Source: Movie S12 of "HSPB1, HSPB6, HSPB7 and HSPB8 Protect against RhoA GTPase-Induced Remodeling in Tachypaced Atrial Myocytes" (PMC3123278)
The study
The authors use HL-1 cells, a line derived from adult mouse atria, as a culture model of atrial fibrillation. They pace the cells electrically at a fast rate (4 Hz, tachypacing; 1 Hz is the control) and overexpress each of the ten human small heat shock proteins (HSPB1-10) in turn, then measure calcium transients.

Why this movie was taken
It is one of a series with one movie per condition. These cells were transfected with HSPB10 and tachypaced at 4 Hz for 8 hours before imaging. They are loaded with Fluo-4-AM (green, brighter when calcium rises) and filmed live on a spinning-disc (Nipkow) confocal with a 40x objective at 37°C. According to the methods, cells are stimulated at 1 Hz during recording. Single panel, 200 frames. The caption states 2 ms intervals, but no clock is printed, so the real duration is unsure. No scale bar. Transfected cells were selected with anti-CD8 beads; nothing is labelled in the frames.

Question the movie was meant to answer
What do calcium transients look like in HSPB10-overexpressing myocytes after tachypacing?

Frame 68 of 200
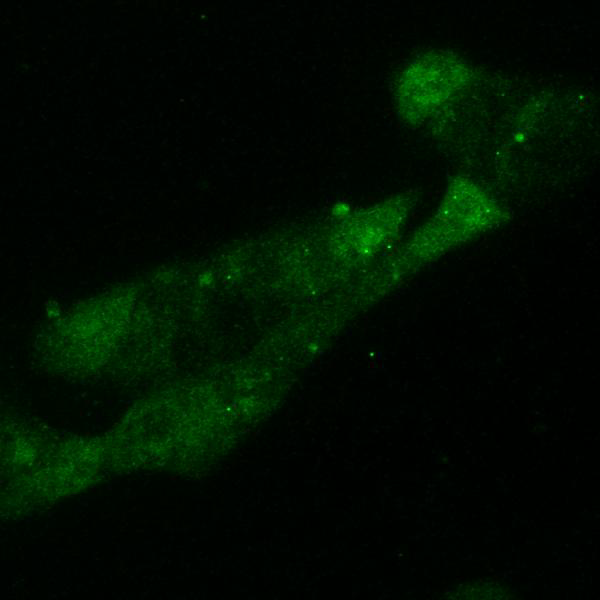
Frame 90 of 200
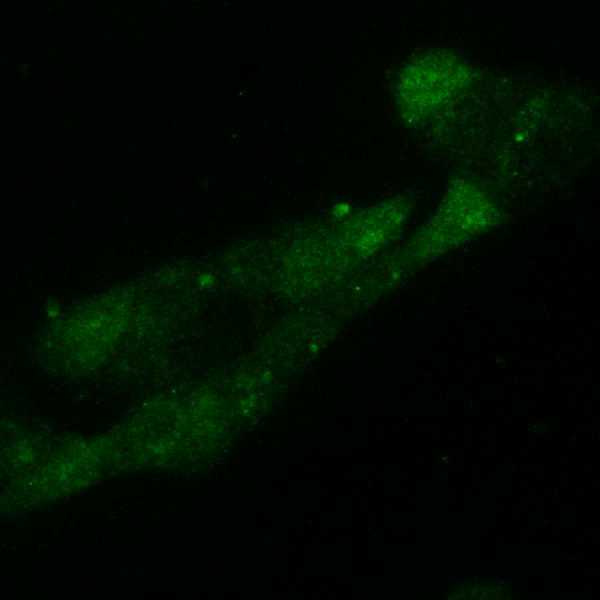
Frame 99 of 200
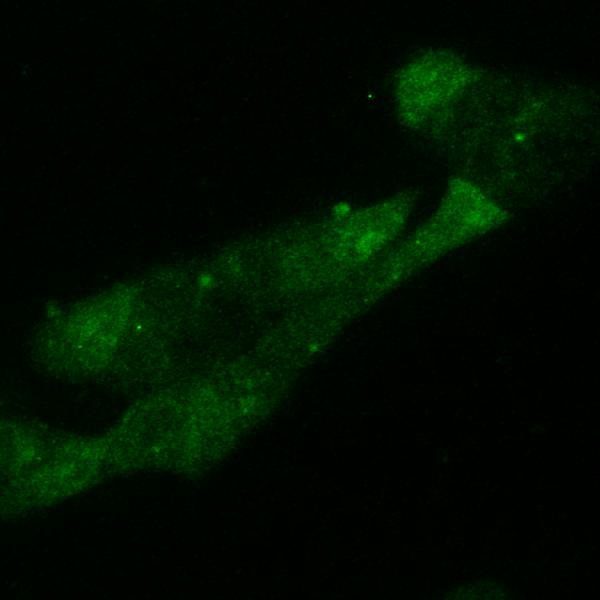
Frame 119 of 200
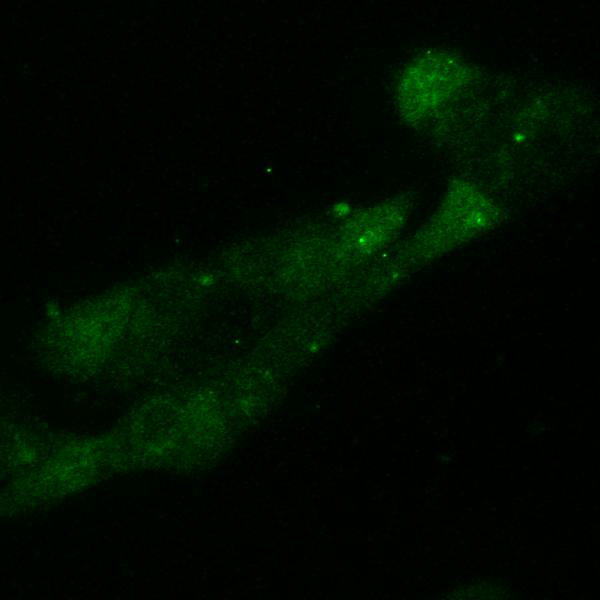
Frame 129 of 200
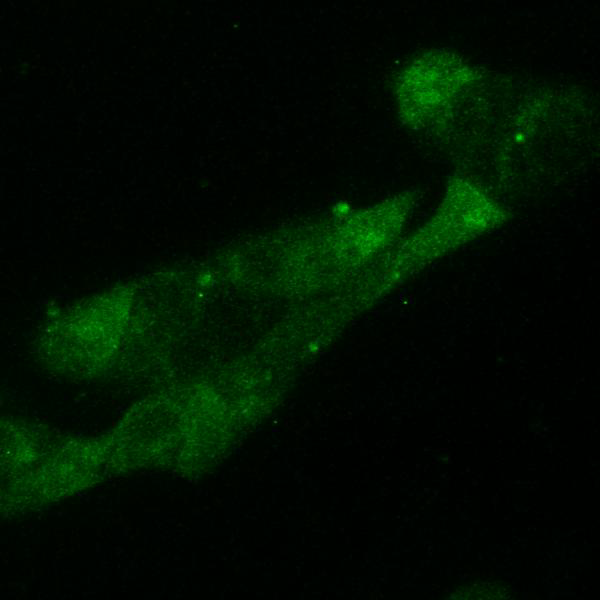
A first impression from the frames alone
Oval compartments fill with the beat but empty much more slowly. Seen: early in a release the brightest part of the shorter cell is the zone near its tip, while during decay (frames 74, 80, 90, 103, 109) a smooth oval behind it stands out and persists as the shaft dims. The notes measured about 13 to 15 frames to half-fall against about 7 in the shaft. Known: nuclear calcium transients lag and outlast cytosolic ones in ventricular myocytes. Inference: if these are nuclei, nuclear calcium stays high for much of each cycle, and under 4 Hz pacing it might not recover between beats, which would favour calcium-dependent transcription during remodelling. The same slow regions also lengthen the cell-average decay, so part of the 'slow clearance' in this condition could reflect how much nucleus is in focus.

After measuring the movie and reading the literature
Likely nuclei fill and empty slowly each beat
In beating HL-1 atrial cells, small areas that are probably nuclei (no stain was used) take up each calcium pulse slightly late and lose it more slowly than nearby cytoplasm, and the untreated control does the same, as already described in other heart cells.

The limit comes first: nothing here is stained, nothing was perturbed, and no movie was recorded at 4 Hz. Nuclear identity, the cause of the slow signal and its behaviour during tachypacing are therefore untested.

The movie needed one correction. An illumination ripple of about ±9% every four frames, also present in the empty background, rides on each trace. Once it is divided out, beats recur every 30 frames. With the stated 1 Hz stimulation that makes a frame about 33 ms, not the captioned 2 ms (inference).

Slow regions were chosen on alternate beats and measured on the others. In this movie half-decay was longer than in adjacent cytoplasm in 9 of 10 regions, and the rise was later in 10 of 10; randomly placed discs gave 39% and 63%. The median half-decay was 9.2 against 7.5 frames (p=0.027), a smaller gap than the first reader's 13-15 against 7. The oval behind the short cell's tip depends on its outline: one segmentation gives 10.7 vs 8.8 frames, a stricter one 8.9 vs 8.8, with only its total width prolonged. The regions also fill late rather than with the beat.

Nuclei are the best explanation for the clearest ovals. A simple low-pass filter of the neighbouring cytosol fits much better than an unfiltered copy. However, only about 2 of 10 regions here and at least 3 of 18 in the control match an oval seen by eye, and some lie in dark or edge zones that are probably not nuclei. Brightness, a stand-in for thickness, correlates with slow decay here (r 0.53), though in two sister movies most slow regions are dimmer than their surroundings.

The 1 Hz control, with neither HSP nor tachypacing, shows longer half-decay in 18 of 18 regions (8.4 vs 5.3 frames). The HSPB8 movie is mixed: 4 of 7 by half-decay, 7 of 7 by width. The tachypaced control could not be measured. So nothing seen is specific to HSPB10 or tachypacing.

The regions keep 49% of peak at mid-cycle but 4% by its end, so at 1 Hz calcium nearly clears. Removing slow pixels shortens the field-average half-decay by about one frame in both this movie and the control, so they do not explain this movie's slower clearance.

The paper's calcium figures show whole-cell traces and peaks only. Late-rising, slow-falling nuclear transients are published in mouse ventricular myocytes with the same dye and rate and in rat ventricular myocytes; atrial nuclear transients are also recorded. Only the cell line would be new. This is expected physiology.

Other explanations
1. Cell thickness or brightness (about 12%). For: in S12 brightness correlates with slow decay (r 0.53) and late filling (r 0.34), and 7 of 10 regions are brighter than their shells. Against: brighter in only 5 of 18 (S1) and 2 of 7 (S10). Thickness was not measured.

2. Non-nuclear compartments, or shells that cross into neighbouring cells with different timing (about 10% for the clear ovals, higher for ragged regions). For: shells are 20 pixels wide and cells touch; the upper-right cell is later as a whole and was excluded. Not separately tested.

3. Illumination ripple, bleaching or drift (under 2%). Ripple is field-wide and divided out; maps repeat between beats.

4. An effect of HSPB10 or tachypacing (about 1-2%). S1, without either, shows at least as large a contrast; one movie per condition.

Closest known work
Nearest: PMC4405540 (opened), neonatal mouse ventricular myocytes, Fluo-4 AM, 1 Hz. Nuclear transients have a significantly later time to peak and longer half-decline; chelating cytosolic calcium abolishes them. Same: dye, rate, late rise and slow fall. Differs: cell type, nuclear-targeted indicator. What is left as new is only the cell line, and without a nuclear stain.

PMC6373492 (opened): adult rat ventricular myocytes, Fluo-4, 1 Hz; nuclear signal delayed with slower decay, attributed to diffusion through pores, raising nuclear diastolic calcium.

PMC10705675 (opened): nuclear transients recorded in adult rat atrial myocytes, amplitude about 0.5 of cytosolic. It cites Kockskämper 2008 on atrial nuclear transients (not opened).

The searches returned no paper measuring nuclear kinetics in HL-1 cells.

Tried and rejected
Per-pixel half-decay and time-to-peak maps were noisy; regional traces on held-out beats replaced them.

The first random-disc null avoided slow areas and was favourable to the claim; it was repeated with discs placed anywhere.

Idea that nuclei explain the slow whole-cell decay here: removing slow pixels shortens half-decay from 9.1 to 8.0 frames in S12 and from 6.0 to 5.1 in S1. The effect is real but about one frame in both, so it does not account for the difference between these two movies.

Claim that calcium stays high for much of each cycle: regions keep 49% of peak at mid-cycle but 4% near the end (shell 32% and 2%).

One script crashed and one overlay failed for S12; the overlay was redone.

